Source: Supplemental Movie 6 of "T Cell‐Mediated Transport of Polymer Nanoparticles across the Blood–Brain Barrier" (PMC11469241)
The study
The authors attach 200 nm PEG-coated polystyrene nanoparticles to the surface of activated mouse CD4+ effector/memory T cells and test how these cells behave at models of the blood-brain barrier.

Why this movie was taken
It belongs to the live imaging of T cells on a TNF-α-stimulated monolayer of primary mouse brain microvascular endothelial cells under flow. Grey is transmitted light (the paper says differential interference contrast) and shows T cells and endothelium; green is epifluorescence from the BODIPY-labelled nanoparticles. Single panel. The white arrow gives the flow direction (right to left); a yellow arrow, seen in the last frame, marks one T cell. In the assay, T cells accumulate for 5 min at 0.2 dyne/cm², then shear is raised to 1.5 dyne/cm². The clock (min:sec) runs from 00:00 to 25:00, about 10 s per frame. Scale bar 30 µm. Which of the paper's individual example cells this is remains unsure.

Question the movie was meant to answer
How does the marked nanoparticle-carrying T cell behave on the endothelial monolayer under flow, and where do its nanoparticles go?

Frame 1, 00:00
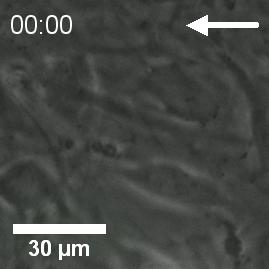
The endothelium here is a monolayer of primary mouse brain microvascular cells, standing in for the vessel wall of the blood-brain barrier. Its cells lie flat and overlapping, their edges and thicker regions showing as long curved ridges in transmitted light. TNF-α has put them in an inflamed state; from other work, this raises ICAM-1 and VCAM-1, which T cell integrins LFA-1 and VLA-4 bind once chemokine signals activate them. An effector/memory CD4+ T cell normally is captured from flow, arrests, polarizes, crawls (often against the flow on ICAM-1) and may then cross the endothelium at or near junctions, or through a cell body.

The T cells added here carry 200 nm PEG-coated particles on their surface, labelled with BODIPY. The experiment asks whether that cargo allows the cell to complete these steps, and whether it stays attached, shifts to the cell's rear, or is lost while the cell squeezes through.

At clock zero the endothelium appears to be waiting: I see no definite T cell and no discrete BODIPY signal on the monolayer. The small dark bodies, a few micrometres across, are probably endothelial granules or debris rather than arrested lymphocytes. Accumulation at low shear has probably only begun.

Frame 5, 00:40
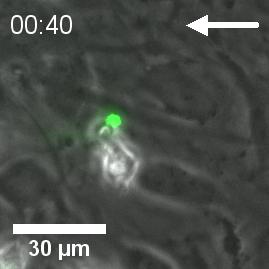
Inflamed endothelium is now capturing T cells from the flow. One cell passed over the monolayer at 00:20 as a flow-smeared streak and was gone ten seconds later, so it was not held. By 00:40 a cell about 12 µm wide sits sharply outlined on the endothelium where there was none at 00:30, so it was stopped or moving slowly when imaged. Another has held at the upstream-to-downstream exit edge since 00:20. Such fast stops probably reflect VLA-4 and LFA-1 binding VCAM-1 and ICAM-1, but one frame cannot show that the new cell is firmly arrested.

An intense BODIPY signal lies at one end of the new arrival, beside a smaller rounded part that could be its own extension or a second cell. Many 200 nm particles are probably clustered there, with glare enlarging the spot. Their cargo evidently does not prevent contact with the endothelium. Whether that end is a uropod is unknown, because the cell has not yet shown a crawling direction.

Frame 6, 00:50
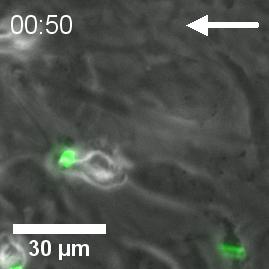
The captured T cell is holding on while flow swings its particle-bearing end downstream. Its body shifts only about 6 µm, but the BODIPY cluster moves nearly 20 µm, from the cell's flank to its downstream end. That is far too fast for crawling, so drag probably turned the cell around adhesions under its body, most likely integrin bonds to ICAM-1 or VCAM-1. Replacement by another cell between frames is less likely but not excluded. The outline now narrows toward the cluster, favouring an extension of this cell over a second cell. The particles thus appear to withstand the drag. Their trailing position resembles a uropod, but flow alone could put them there.

Recruitment continues: a blurred, probably moving cell appears at the upper downstream edge, and the cell held at the lower one also carries BODIPY signal. A streaked signal farther upstream has no clear cell beneath it; it could be a particle-carrying cell that moved between the two exposures, or free particles.

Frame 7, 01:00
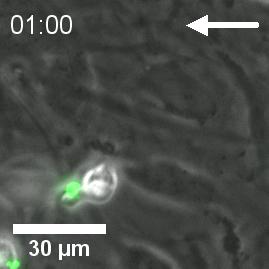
The captured T cell is still held on the endothelium but not yet firmly settled. It rounds into a compact, sharply edged body about 11 µm wide and draws its particle-bearing lobe closer, from about 12 to 9 µm between centres. The body shifts about 4 µm and the BODIPY cluster about 10 µm, both mostly across the flow, so simple downstream drag does not explain the move. Probably some integrin bonds let go while others held, letting the cell pivot as its cortex contracted. Replacement by a similar cell remains possible at this frame spacing.

The particles sit on a small lobe joined to the body by a narrow neck, still on the downstream side. An extension of the same cell remains likelier, though a small attached cell or fragment could look similar.

The streaked upstream signal and the blurred upper cell are both gone, so neither was stably held. The particle-carrying cell at the lower downstream edge remains.

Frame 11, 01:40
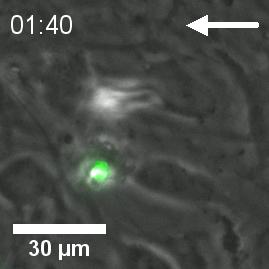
The captured T cell has switched from rounded attachment to spreading. Its body keeps a refractile rim until 01:10. By 01:20 it has flattened into a thin, low-contrast sheet within one outline shared with the particle-bearing lobe, so a separate cell or fragment is now less likely. Probably integrin engagement let actin push the front outward while the cortex relaxed.

The BODIPY cluster then moves about 11 µm in 40 s, mostly upstream, onto the former body position. Flow cannot do that, so the cell probably pulled its rear forward by contraction. The cluster now caps a compact bright remnant, with the thin front probably reaching the dark granules across the flow. This supports a uropod-like rear carrying the particles. The lost refractility could also mean the front has begun to slip beneath the endothelium, but flattening on top would look similar.

The particle-carrying cell downstream has left view, and other cells are passing without stable arrest.

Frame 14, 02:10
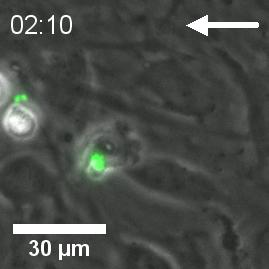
The captured T cell now appears to be starting diapedesis, passing its front beneath the endothelium while its particle-bearing rear stays above. From 01:50 the compact bright remnant shrinks to a small ring about 6 µm wide. Beside it, a thin phase-dark area enlarges across the flow and upstream, bringing the whole footprint to roughly 20 µm. In other flow assays, this bright-to-dark change marks T cells slipping under endothelium, probably as actin drives the front and myosin squeezes the rear. This strengthens the earlier possibility, but flattening on top is not excluded, and no junction or pore can be identified.

The BODIPY cluster shifts only about 3 µm and stays on the remnant, so the particles are retained at the rear rather than carried forward. A second BODIPY spot beside it at 01:50 is gone by 02:00; it probably belonged to a passing cell, though particle loss is possible.

Downstream, two round cells are newly captured or passing slowly, with a small particle cluster between them.

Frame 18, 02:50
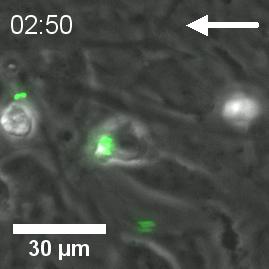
The captured T cell is drawing its rear into the area its front has already occupied. The BODIPY cluster moves about 6 µm in small, consistent steps, mostly across the flow and slightly upstream, so myosin-driven contraction is a likelier cause than drag. The small ring beside the cluster shrinks until only a bright cap remains. The front becomes a smoother phase-dark area, but its rim brightens instead of fading and its upstream edge barely advances, so the whole footprint gets shorter. In other flow assays, T cells lose their bright ring as they pass under brain endothelium and keep it while the body stays above (PMC3777879). The cell may therefore be gathering itself on top, which weakens the diapedesis reading without excluding it. The particles stay at the rear, with no clear loss.

Downstream, one of the two round cells left by 02:20. The other has held within about 1–2 µm, so it is arrested. Its interior loses brightness, probably as it begins to settle. The paired particle spots stay beside its tapered end and so probably belong to this cell. Other labelled streaks pass without being held.

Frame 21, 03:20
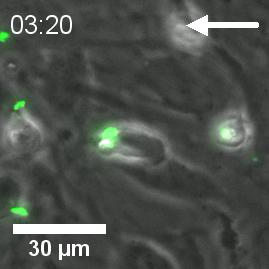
The captured T cell has resumed advancing, probably crawling on top of the endothelium, with its front extending upstream while its loaded rear follows more slowly. The phase-dark front gains about 6 µm in 30 s, against the flow, whereas the BODIPY cluster moves only about 3 µm, mostly across it. The cell therefore lengthens to about 22 µm, so the earlier shortening was temporary. Actin probably drives the front and integrin bonds to ICAM-1 give it traction. The halo along both sides of the dark front is now clearly brighter than at 02:50. A front slipping beneath the endothelium should lose that halo, so the earlier sign of diapedesis was more likely a thin front spread or probing from above. The particles stay at the rear.

The arrested downstream cell is following the same course: it dims and spreads, its body moving about 5 µm across the flow. A tapering process links it to the particle spots, strengthening the case that they are its cargo.

Upstream, a particle-carrying cell present by 03:00 holds for 20 s within about 2 µm, so it is probably arrested; unsteady protrusions on its upstream side suggest it is beginning to polarize. Other cells pass without being held.

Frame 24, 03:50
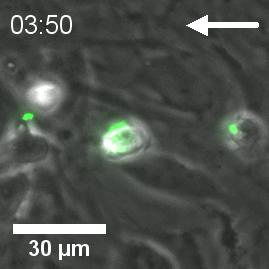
The captured T cell has reversed its advance, pulling its front back and rounding up again. The front turns ragged by 03:40. By 03:50 it has withdrawn about 4–5 µm downstream, while the rear barely moves, leaving a thicker, refractile cell about 16 µm long. Integrin bonds at the front probably failed or were released as myosin contracted the cortex. This weakens the earlier diapedesis reading: the cell may have been flat on top, or it backed out of a failed attempt. A second cell landing over it is less likely. BODIPY signal now spreads over much of the body; particles may have redistributed, but refraction through the rounded cell could also spread their light.

The other two cells keep spreading. The upstream one turns phase-dark, its body moving upstream with its particles trailing. The downstream one flattens further and draws its particle cluster about 5 µm upstream and toward its body, against drag, confirming attachment. A newly seen bright cell beside it is not yet shown to be arrested.

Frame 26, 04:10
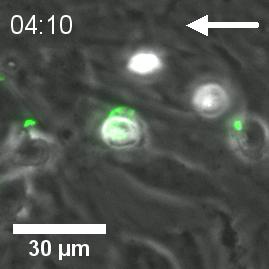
The central T cell has pulled itself into a compact, refractile body on top of the endothelium. A ring about 12 µm wide replaces the 16 µm outline, while the BODIPY signal shifts about 5–6 µm across the flow and gathers into a granular crescent beside it. Front retraction and cortical contraction would do this. A faint margin outside the ring on the upstream side is probably what remains of the withdrawn front. A second cell sitting over the first is less likely: the outline shrank through an intermediate shape at 03:50, and the total BODIPY signal is about what it was at 03:40, whereas a second loaded cell should have added to it. An unloaded one is not excluded. The diffuse BODIPY inside the ring could be particles spread over the body or light refracted through it, so particle redistribution is unproven.

The upstream T cell keeps crawling against the flow. Its phase-dark body leads by about 3 µm and its particle cluster follows by about 2 µm, supporting a loaded uropod. The downstream cell draws its cluster another 2 µm toward its body. The bright cell beside it has gone, so it was not held; two newcomers upstream have yet to show arrest.

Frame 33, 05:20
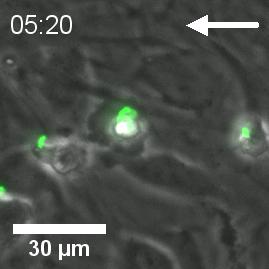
The central T cell probably begins a new transmigration attempt. Its bright body changes little until about 04:40, then shrinks from roughly 12 to 7 µm wide by 05:20, while phase-dark lobes with bright margins emerge around it, on its downstream side and across the flow. Volume is probably being pushed by actin and myosin into thin extensions beneath the endothelium, although spreading on top could look similar. The BODIPY cap compacts and stays on the bright remnant, so the cargo still sits with the part not yet flattened. A second cell over it remains possible, but one cell rounding and then re-entering now explains the sequence more simply.

The downstream T cell now crawls clearly: its body advances about 11 µm against the flow in 70 s, with the particle cluster trailing by about 7 µm, as a loaded uropod would. The upstream cell's cluster also moves about 3–4 µm, partly against flow. The two newcomers were not held where they were seen, and after 04:20 no other unattached cells appear, which could mark the end of accumulation.

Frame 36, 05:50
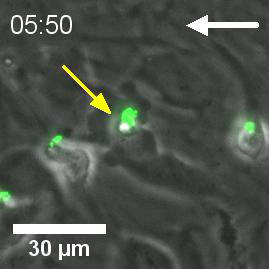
The central T cell, now singled out by the authors' arrow, is moving most of its volume out of the rounded body and into flat extensions, probably beneath the endothelium. Its bright remnant shrinks steadily from about 7 to 3–4 µm, while the phase-dark lobe on one flank advances some 4 µm upstream and a dark patch appears on the opposite flank. The lobes lack the bright halo around its two crawling neighbours, which favours diapedesis over spreading on top, though focus alone cannot prove it. Actin probably pushes the lobes out as myosin empties the rear. The BODIPY cluster moves only about 1 µm and none is visible in the lobes, so the particles remain with the last part to enter.

The downstream cell keeps crawling: its cluster follows the body about 4–5 µm against flow. The upstream cell becomes a haloed oval with its cluster at one end. None of these cells detaches, so their adhesions are holding even if shear has risen on schedule.

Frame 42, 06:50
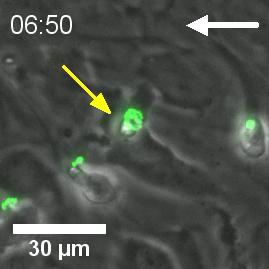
The central T cell is holding flat extensions out on both flanks while its loaded rear stays almost in place. On the side facing the downstream crawler, the curved margin of the phase-dark lobe straightens by 06:20 into a bright line running from the rear to a neighbouring endothelial ridge. The lobe has therefore probably broadened to meet that ridge rather than withdrawn, although part of it could have thinned. On the opposite flank the dark patch enlarges upstream and gains a bright border. Actin is probably driving both, beneath the endothelium. The small bright remnant persists at about 2–3 µm, so entry looks incomplete.

The BODIPY cluster moves only about 1–2 µm and opens into a ring roughly 6 µm wide from about 06:30. Particles have probably rearranged around the rounded rear, with no clear loss or transfer into the lobes.

The downstream cell stays haloed, hence probably on top, and crawls about 10 µm obliquely against flow, its cluster keeping pace behind, as actin at the front and rear contraction would produce. The upstream cell elongates but hardly travels. Another loaded cell at the downstream edge moves about 3 µm, partly upstream.

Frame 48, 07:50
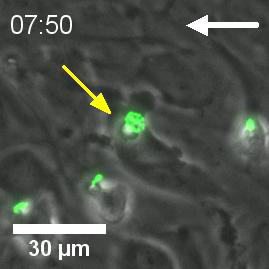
The central T cell is probably feeding more of its front beneath the endothelium, on both sides of its anchored, loaded rear. One phase-dark lobe becomes rounder behind a bright border, while on the flank facing the downstream crawler a dark front with a ragged margin pushes on along the endothelial ridge from about 07:20. By 07:50 it reaches some 17 µm from the BODIPY cluster, upstream and across the flow. Neither lobe has a crawling cell's halo, which favours diapedesis, but the small bright remnant persists, so entry looks incomplete.

The BODIPY ring fills into a patchy disc but moves only about 1 µm. Particles are probably crowding on the rear, with none visible in the lobes.

The downstream crawler's rear catches up, its cluster moving about 8 µm obliquely against flow and its body about 6 µm, consistent with rear contraction. The cell at the downstream edge drags its compacting cluster about 4 µm upstream. The upstream cell loses its crisp outline, perhaps spreading, while its cluster stays put.

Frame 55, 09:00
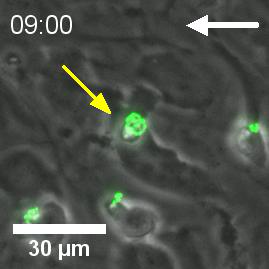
The central T cell appears to be stalled partway through entry, with its front spread, probably beneath the endothelium, and its loaded rear held above. The larger front still reaches about as far as before, but its ragged margin smooths into a continuous bright edge, while the lobe on the opposite flank loses contrast, comes back and makes no clear net advance. Protrusion is probably still remodelling without emptying the rear, as the bright remnant persists. The BODIPY patches shift under 1 µm and show darker gaps, so particles are rearranging on the rear, with none visible in the lobes. Whether this cargo slows entry cannot be judged without unloaded cells.

The downstream crawler advances about 10 µm obliquely against flow, its cluster following by 8–9 µm on a narrow tail, as a loaded uropod would. The cell at the downstream edge loses its front margin, then re-extends a rounded one about 5 µm farther upstream and drags its cluster some 4 µm. The upstream cell regains a tapered outline, weakening my suggestion that it was spreading.

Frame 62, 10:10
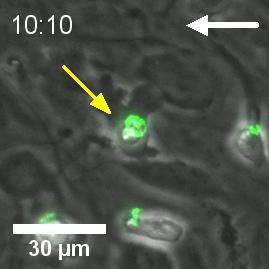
The central T cell is partly reversing its entry, pulling its larger front back toward the loaded rear. The front holds until about 09:20, then its bright margin sweeps inward. By 10:10 only a small dark lobe remains, its tip about 11 µm from the BODIPY cluster instead of at least 18 µm. Front adhesions probably released while myosin retracted the cortex. The rounded body beside the cluster becomes broader and more distinct, suggesting that volume returned to it. The stall I described at 09:00 was therefore temporary. The opposite lobe persists, though its bright border fades, and dark patches appear next to it, perhaps new protrusions. The particles move only about 1 µm and stay on the rear.

The downstream crawler changes from broad and flat to narrow and refractile, advancing about 8–9 µm obliquely against flow with its cluster keeping pace. The downstream-edge cell rounds into a bright body, losing its flat front and drawing its cluster about 5 µm upstream, probably by contraction. The upstream cell barely moves.

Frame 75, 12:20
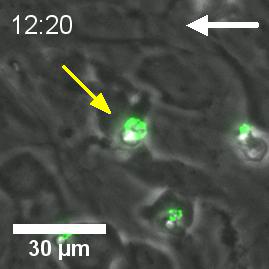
The downstream crawler has stopped crawling and is probably crossing the endothelium. At 10:30 its haloed body shortens, and by 10:50 a small phase-dark lobe without a halo appears on its flank. The lobe grows to roughly 15 µm wide by 11:40 while the refractile body empties into it, leaving a bright remnant of about 2–3 µm at 12:20. Actin probably drives the lobe beneath the endothelium as myosin squeezes the rear. The BODIPY cluster is carried about 12 µm upstream and stays by the remnant, now over the dark area. It is retained, but its height relative to the endothelium is unresolved.

The downstream-edge cell also loses its bright body beside a dark, bright-edged area and keeps its cluster, so it may be entering too.

The central T cell re-extends dark, bright-edged lobes, mainly across the flow, but its loaded rear moves under 1 µm. A loaded neighbour emptying within two minutes shows that carrying particles does not by itself cause this delay, but that neighbour's BODIPY signal is only about a third as strong, so an effect of a heavier load remains possible. The upstream cell rounds up, its cluster swinging about 3 µm downstream.

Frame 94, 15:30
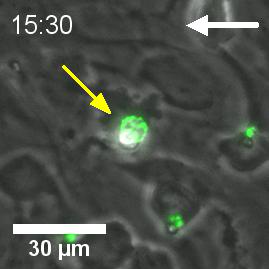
The upstream cell, round and haloed until about 12:50, is now probably crossing the endothelium. By 13:20 its halo has gone and a phase-dark lobe has opened. By 15:30 the lobe is smooth and bright-edged, roughly 15 µm across, with only a small bead left beside the BODIPY cluster. Actin-driven protrusion under the endothelium, with myosin emptying the rear, would do this within a minute or two. The cluster moves only about 2 µm, so the particles stay at the rear.

The former downstream crawler advances its dark front across the flow while its remnant shrinks, leaving its cluster at the opposite, trailing end. It thus probably migrates beneath the endothelium with its cargo, though the remnant may still be above. The downstream-edge cell's dark area also extends upstream.

The central T cell partly reverses its entry. From 13:00 to 14:20 its lobes across the flow lose about 40% of their dark area, while its bright rear grows nearly threefold by 14:30. The rear shrinks by 15:00 as the lobes partly return, then swells again by 15:30. Volume is probably passing back and forth between them. The particles stay on the rear, shifting under 1 µm. Three loaded neighbours apparently advancing further show that carrying particles is not in itself a block, though each has only about a quarter to a third of this cell's BODIPY signal.

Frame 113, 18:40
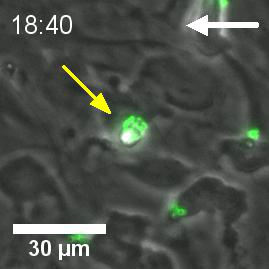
The former downstream crawler is now probably migrating beneath the endothelium, its front far ahead of its cargo. From about 16:30 its phase-dark body reshapes into a lobed, then smooth, bright-edged front without a halo. This front advances roughly 15 µm upstream by 18:40, probably by actin-driven protrusion. The cluster moves only 3–4 µm, across the flow, and the bright remnant beside it becomes hard to find, so the rear has emptied or nearly so. The particles stay at the trailing end, though their height relative to the endothelium remains unresolved.

The central T cell still cannot empty its rear. Between 15:30 and 16:10 its bright rear halves as the lobes re-extend across the flow, but the remnant then stops shrinking. The lobes withdraw by about 17:20, regrow by 18:20 and lose contrast again by 18:40, while the granular BODIPY shell moves under 1 µm. Protrusion clearly works, so the bottleneck is at the rear or at the endothelium. In other work, T cells without myosin IIA push protrusions under brain endothelium yet fail to bring the nucleus through (PMC3777879); whether the nucleus is held here is a guess.

The downstream-edge cell's cluster moves about 3 µm upstream; the upstream cell barely travels. At the far flank, BODIPY signal comes into view from about 17:10 on a haloed cell whose front was already there, so this cell is loaded too.

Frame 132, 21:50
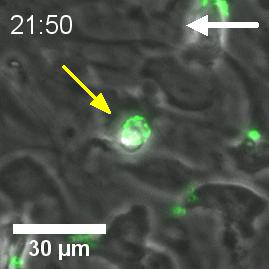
The former downstream crawler is now pulling its cargo apart as it migrates, probably beneath the endothelium. Its phase-dark front advances roughly 6 µm upstream. From about 20:50 the BODIPY cluster stretches, and by 21:30 it is two groups: one follows the dark body, ending about 7 µm away, while the other, the brighter of the two, barely moves. The stationary particles may be held on a stretched uropod or already shed on the endothelium. The peak signal falls, but the total over both groups stays nearly unchanged, so the particles are spreading out rather than being lost to the flow. Passage of the moving group below the monolayer is unproven.

The central T cell reverses another attempt. Its lobes stay broad across the flow until about 20:50 while its rear is narrow; they then lose nearly half their dark area within 40 s, leaving small knobs, as the rear more than doubles in bright area to reach 8–10 µm across by 21:50. This opposite timing suggests volume passes between front and rear. The particles cover more of the rounded rear, though refraction may spread their light.

The upstream cell's cluster stays put while its dark body loses contrast. The loaded cell at the far flank gains a phase-dark lobe, perhaps starting entry. A new haloed, loaded cell settles in the downstream corner.

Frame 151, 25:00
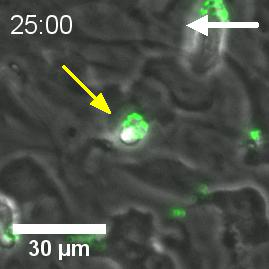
The central T cell ends the recording with diapedesis still incomplete. It makes further attempts: dark lobes grow a little across the flow at about 22:50, shorten as the rear brightens at 23:20, then broaden again from 24:00 before losing definition. Its refractile part loses about a third of its bright area from 21:50, but at 25:00 it is still larger than during the broad-lobed phase before 21:00, so less of the cell has been moved forward than then. The BODIPY shell moves only about 1 µm and stays on the unemptied rear: the cargo is retained, without visible transfer beneath the endothelium.

The former downstream crawler keeps separating its particles. One group follows the dark body about 3 µm upstream while the other moves under 1 µm and keeps its brightness, widening the gap from about 7 to 10 µm. This favours shedding onto the endothelium, firmly enough to resist the flow, though a thin tether could remain.

The downstream-edge cell's dark front broadens while its dim particles lag. The upstream cell's dark body shrinks or leaves focus beside its stationary cluster. The far-flank cell extends about 3 µm across the flow but keeps bright borders, leaving entry unproven. A haloed, loaded cell in the downstream corner carries its particles about 8 µm across the flow, probably crawling on top.

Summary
TNF-α-inflamed brain endothelium captures T cells from flow, probably through integrins binding ICAM-1 and VCAM-1. Actin then pushes the T cell front forward while myosin pulls up the rear, where the BODIPY particles ride. The central T cell was held by 00:40, swung its cargo downstream at 00:50, and flattened by 01:40. Its first dark front (02:10) gained a bright halo by 03:20, so it was probably crawling on top; it rounded up from 03:50, most likely as one cell. From 05:20 it sent halo-free phase-dark lobes, probably beneath the endothelium. Its bright, loaded rear was smallest at about 06:00–09:00. The lobe facing the downstream crawler withdrew by 10:10, and the rear swelled again near 14:30, 15:30, 21:50 and 23:20, each time as the lobes shrank. The downstream crawler moved against flow with its cargo trailing (04:20–10:10), then turned phase-dark and lost its halo by 12:20, probably crossing. Its particles later split into two groups (by 21:30). The upstream cell made a similar change by 15:30. No arrested cell was seen to detach after 04:20, through the scheduled rise in shear.

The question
The marked T cell arrests, polarizes and repeatedly sends its front out, probably under the endothelium, but never empties its rear within 25 minutes. Its particles stay on that rear, with no clear loss and no visible transfer into the lobes. The movie answers this partly. Retention at the rear is clear: 05:20, 10:10 and 25:00 show the BODIPY shell beside the bright remnant. Incomplete diapedesis is the best reading, supported by the halo-free dark lobes at 05:20 and 07:50, the retraction at 10:10, and the persisting remnant at 25:00; in other flow assays a lasting bright ring marks a T cell body still above brain endothelium (PMC3777879). No frame resolves height, so flattening on top is not excluded. Cargo is probably not required for such a stall: in Movie 7 of the same paper, which shows no BODIPY signal, a marked cell also stays round and bright beside a changing dark lobe from about 10 to 25 min. Nor does cargo always prevent crossing: in Movie 4 a marked, loaded cell turns dark, loses its halo and moves on with its particles trailing. These are single cells, so a change in frequency cannot be judged.

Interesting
1. The amount of cargo may still matter. The marked cell's BODIPY signal is three to four times that of the neighbours that probably crossed, over about 60 µm² instead of 15–25. T cells cross this endothelium through pores close to 5 µm wide (PMC8121105), so a crowded rear could jam. Confidence is low, because refraction may enlarge the signal and Movie 7 shows a stall without it. Test: sort cells by particle load, include unloaded cells, and score crossing time.

2. The marked cell's lobes shrink as its rear swells (correlation about −0.7 from 09:10 to 25:00, with no delay), while the rear stays within a few micrometres from 05:50. Volume may shuttle through a fixed constriction, with the nucleus perhaps held above; T cells lacking myosin IIA stall in this way (PMC3777879). The opposite timing is fairly certain, the nucleus a guess. Test: confocal imaging with nuclear and junction labels, and myosin inhibition.

3. The former downstream crawler's particles split, and the gap widens from about 7 to 10 µm (21:50–25:00) while the group left behind neither moves nor dims. Crossing may strip cargo onto the endothelium, or a thin uropod tether may persist. The split is certain, shedding only moderately likely. Test: membrane-labelled T cells with three-dimensional particle tracking.

